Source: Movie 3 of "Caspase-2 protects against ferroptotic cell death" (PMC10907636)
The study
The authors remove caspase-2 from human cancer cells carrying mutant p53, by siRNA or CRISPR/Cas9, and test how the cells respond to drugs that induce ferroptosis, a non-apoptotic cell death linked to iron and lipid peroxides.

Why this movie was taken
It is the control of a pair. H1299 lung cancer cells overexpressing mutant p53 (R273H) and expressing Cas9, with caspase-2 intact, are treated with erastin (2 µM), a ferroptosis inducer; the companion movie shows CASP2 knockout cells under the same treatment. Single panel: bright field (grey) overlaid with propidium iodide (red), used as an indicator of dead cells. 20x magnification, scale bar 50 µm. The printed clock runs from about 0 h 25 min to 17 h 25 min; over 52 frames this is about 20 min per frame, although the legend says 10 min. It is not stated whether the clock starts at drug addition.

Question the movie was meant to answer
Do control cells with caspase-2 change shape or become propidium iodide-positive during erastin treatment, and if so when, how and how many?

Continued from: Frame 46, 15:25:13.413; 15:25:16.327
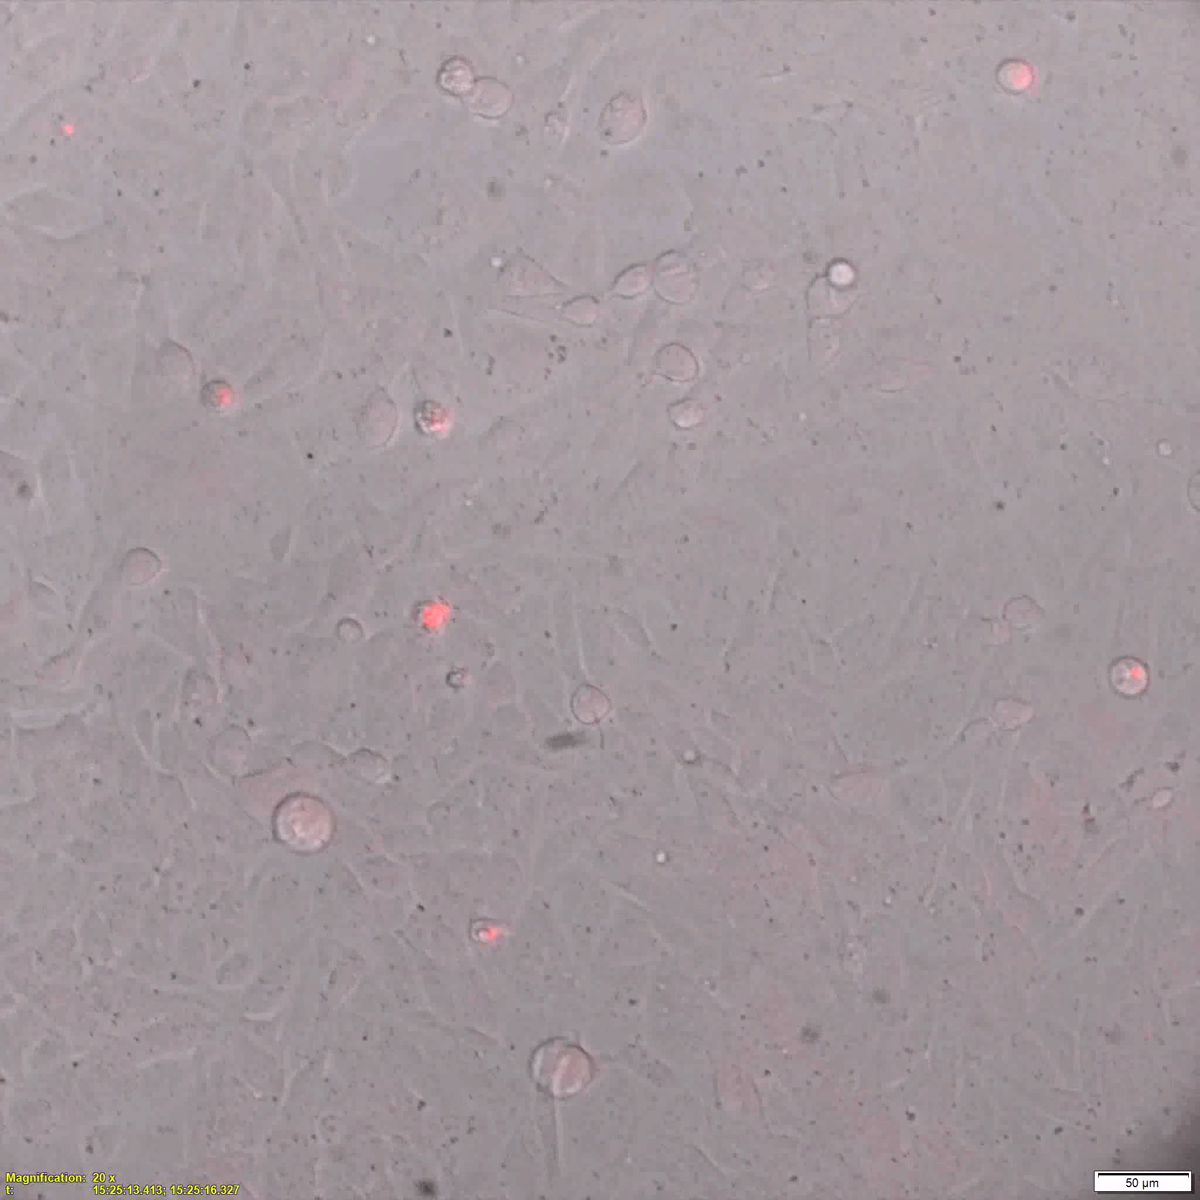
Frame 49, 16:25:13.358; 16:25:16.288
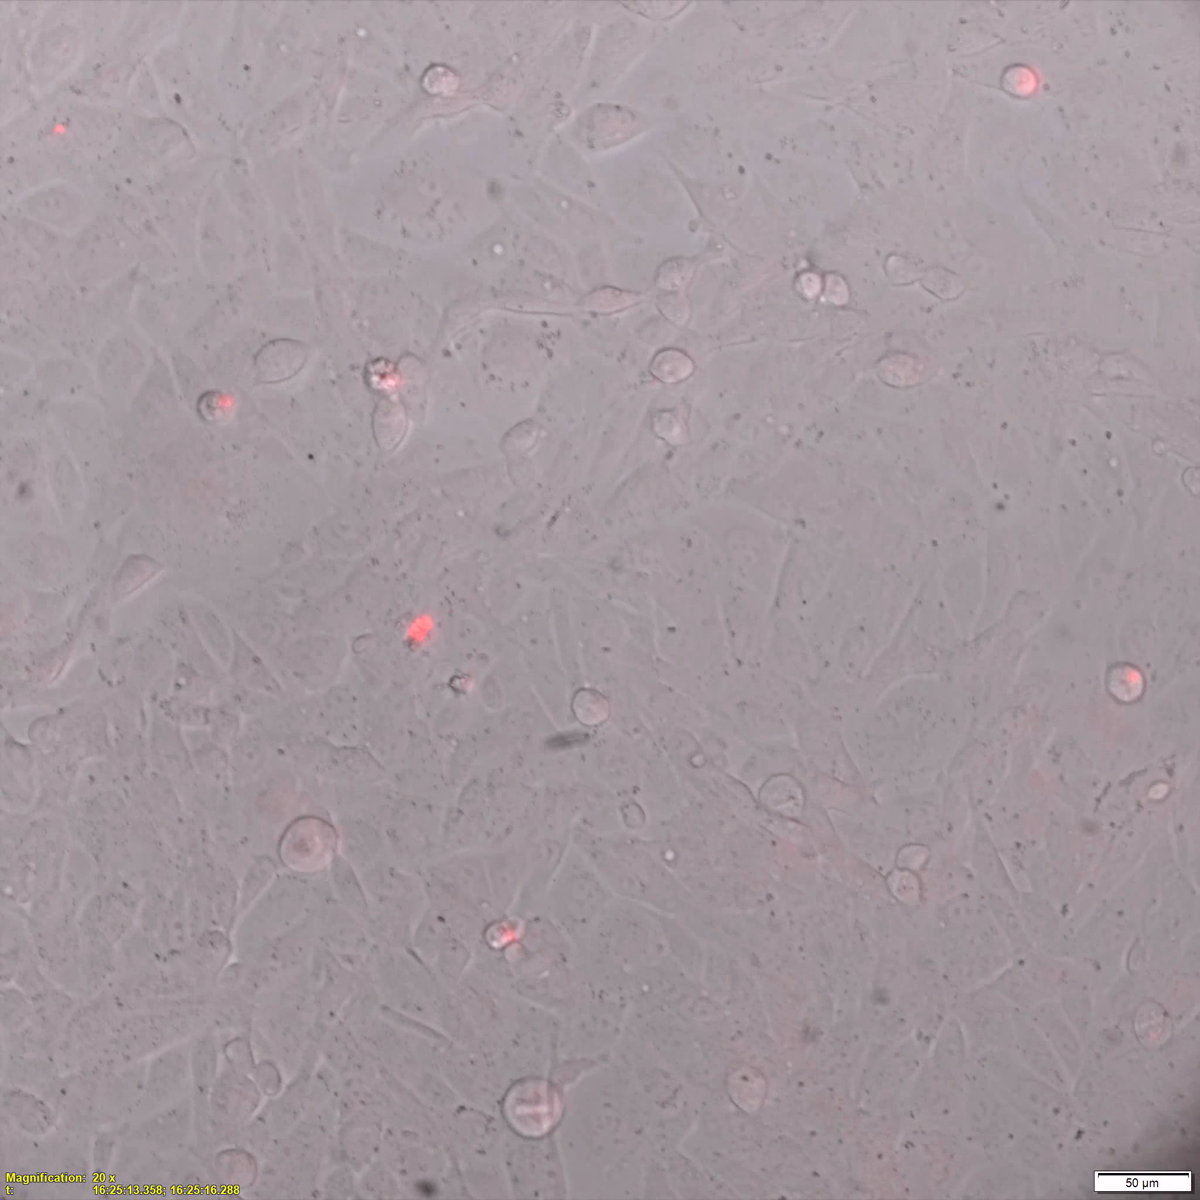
The sheet is still dividing under erastin at 16:25, so most cells keep both membrane integrity and the capacity for mitosis. Right of the upper centre, a rounded cell with a plate-like line at 16:05 is two bodies 20 min later, and a lower-right cell does the same. Below the giant, a touching pair at 16:05 is already spreading by 16:25.

The large cell near the bottom is still round and undivided, so separating chromosomes now look unlikely. Its internal bands form a cross by 16:05 and persist to 16:25, probably a branched metaphase plate. Extra spindle poles pulling chromosomes along several axes could create this pattern and prolong mitosis, although the chromosomes and spindle are unlabelled.

The giant in the lower left remains about 30 µm across but becomes smoother, with a darker central spot. This slightly weakens the case for degeneration, though it has not re-spread. Clear propidium iodide signal stays in the established dead bodies. One in the upper left shifts beside living neighbours, which may be carrying it.

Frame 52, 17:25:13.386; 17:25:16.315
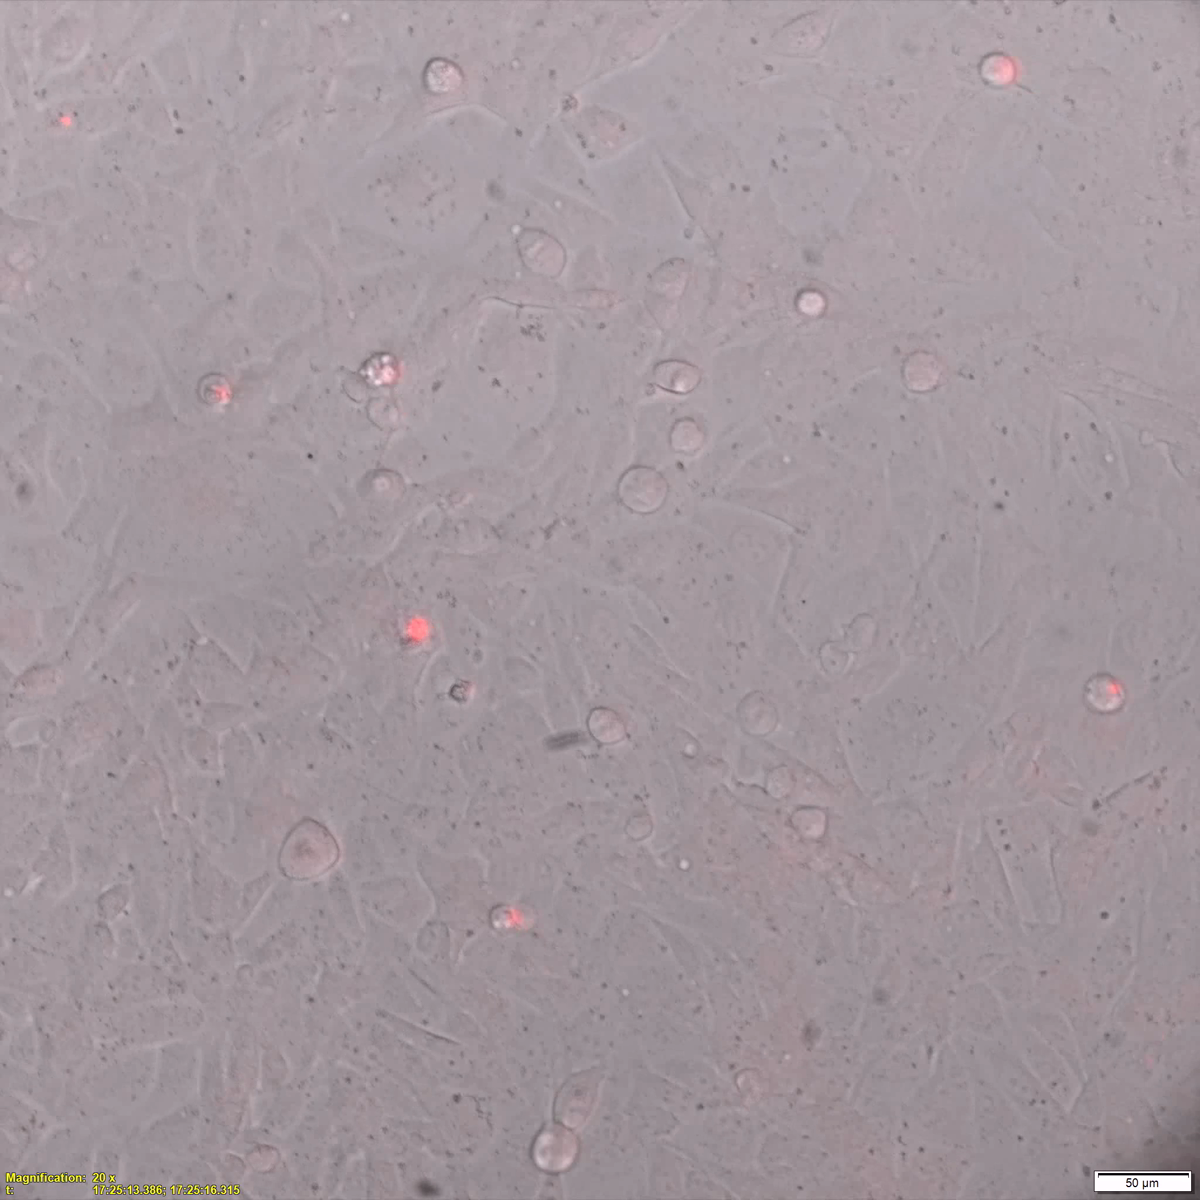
The sheet ends the movie living and dividing, with no ferroptotic wave by 17:25. Clear propidium iodide signal marks about seven bodies, one of them only a small fragment, all already stained an hour earlier. At 16:45 a dividing pair near the lower right edge carries a bright speck in one daughter, probably engulfed debris, so a stained speck does not by itself mark a dying cell.

The large cell near the bottom leaves its long mitosis. Its cross-like bands fade by 16:45, it becomes irregular and lobed by 17:05, and by 17:25 it is a smaller, smooth round body touching a flatter cell that already lay against it at 16:25. Failed cytokinesis beside a neighbour, or unequal division with material lost, could explain this. The lower-left giant loses its spherical outline and becomes angular, which favours re-attachment over slow death. Right of centre, an ovoid cell becomes two touching bodies, while another cell rounds up nearby, probably entering mitosis. Right of the upper centre, a recent daughter flattens away from the compact, unstained ball that had overlain its mother, so the ball is not a product of that division.

Most caspase-2-intact cells therefore keep their membranes sealed, probably through remaining glutathione and GPX4 activity. Whether caspase-2 provides that protection depends on the knockout movie.

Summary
These H1299 cells survive and divide under erastin throughout the recording. From other work, erastin blocks cystine import and lowers glutathione, so GPX4 can no longer clear lipid peroxides and membranes rupture. Here that failure does not spread. At 0:25 the cells form a nearly confluent sheet with about five propidium iodide-positive bodies, most weakly stained. By 7:25 there are six, one having come in from the right edge already stained. Cells round up, become touching pairs and re-spread from before 2:45 to the end.

A giant cell in the lower left retracts from 7:45, stays spherical from about 10:05, lobes at 12:45, regains a smooth outline by 14:05 and becomes angular by 17:25, probably after faulty mitosis. One cell in the upper left collapses into a blistered ball by 11:05 and is clearly propidium iodide-positive by 13:05. Peroxide defences probably hold in most cells, but glutathione, GPX4 activity and lipid peroxides were not measured.

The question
Control cells change shape often, but mostly reversibly, as mitotic rounding does. Few become propidium iodide-positive: six bodies are clearly stained at 7:25 and seven at 17:25, one of them a small fragment. The only cell seen to go from unstained to positive is the upper-left one, and it shrinks and becomes granular first, without the ballooning often described in ferroptosis. A central body, weakly stained from the start, brightens nearly fourfold between 10:25 and 11:45 while the others hold steady. Staining also undercounts death: a central cell reduced to fragments by 3:25 never stains clearly.

For this field and period, there is no widespread death. The companion CASP2 knockout movie, measured the same way, has no stained area until about 11:45, then eight by about 13:45 and more than two hundred by about 17:25, against seven here. That contrast fits caspase-2 protecting these cells, but it is one field of each genotype, with drug timing unstated, no vehicle control, and floating dead cells possibly lost.

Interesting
1. Multipolar and failed divisions. Right of centre, a cell with a Y-shaped plate becomes three bodies at 5:05; the upper-centre cell does the same at 12:05. The upper-left cell that died had first stayed round for nearly two hours, split by 7:25 and rejoined by about 9:05. In other work, extra centrosomes activate caspase-2 through the PIDDosome (PMC5287111), and caspase-2 kills blood cells that fail cytokinesis (PMC11524169), so this death could be caspase-2-dependent. Confidence is good for abnormal mitosis, low for that link. Label chromosomes and centrosomes, with and without caspase-2 and erastin.

2. Delayed staining. The upper-left cell collapses about two hours before it stains clearly, perhaps apoptosis followed by secondary membrane rupture. Confidence is good for the order, low for the pathway. Add caspase-3 and lipid-peroxide reporters, and try ferrostatin-1 or a caspase inhibitor.

3. Persistently round, unstained cells. A cell near the top stays round from 0:25 to 17:25, too long for ordinary mitosis, and a smaller ball right of the upper centre persists from about 9:45. They may be loosely attached, arrested or dying with sealed membranes. Confidence is good for persistence, low for their state. Test with a viability dye and a cell-cycle reporter.

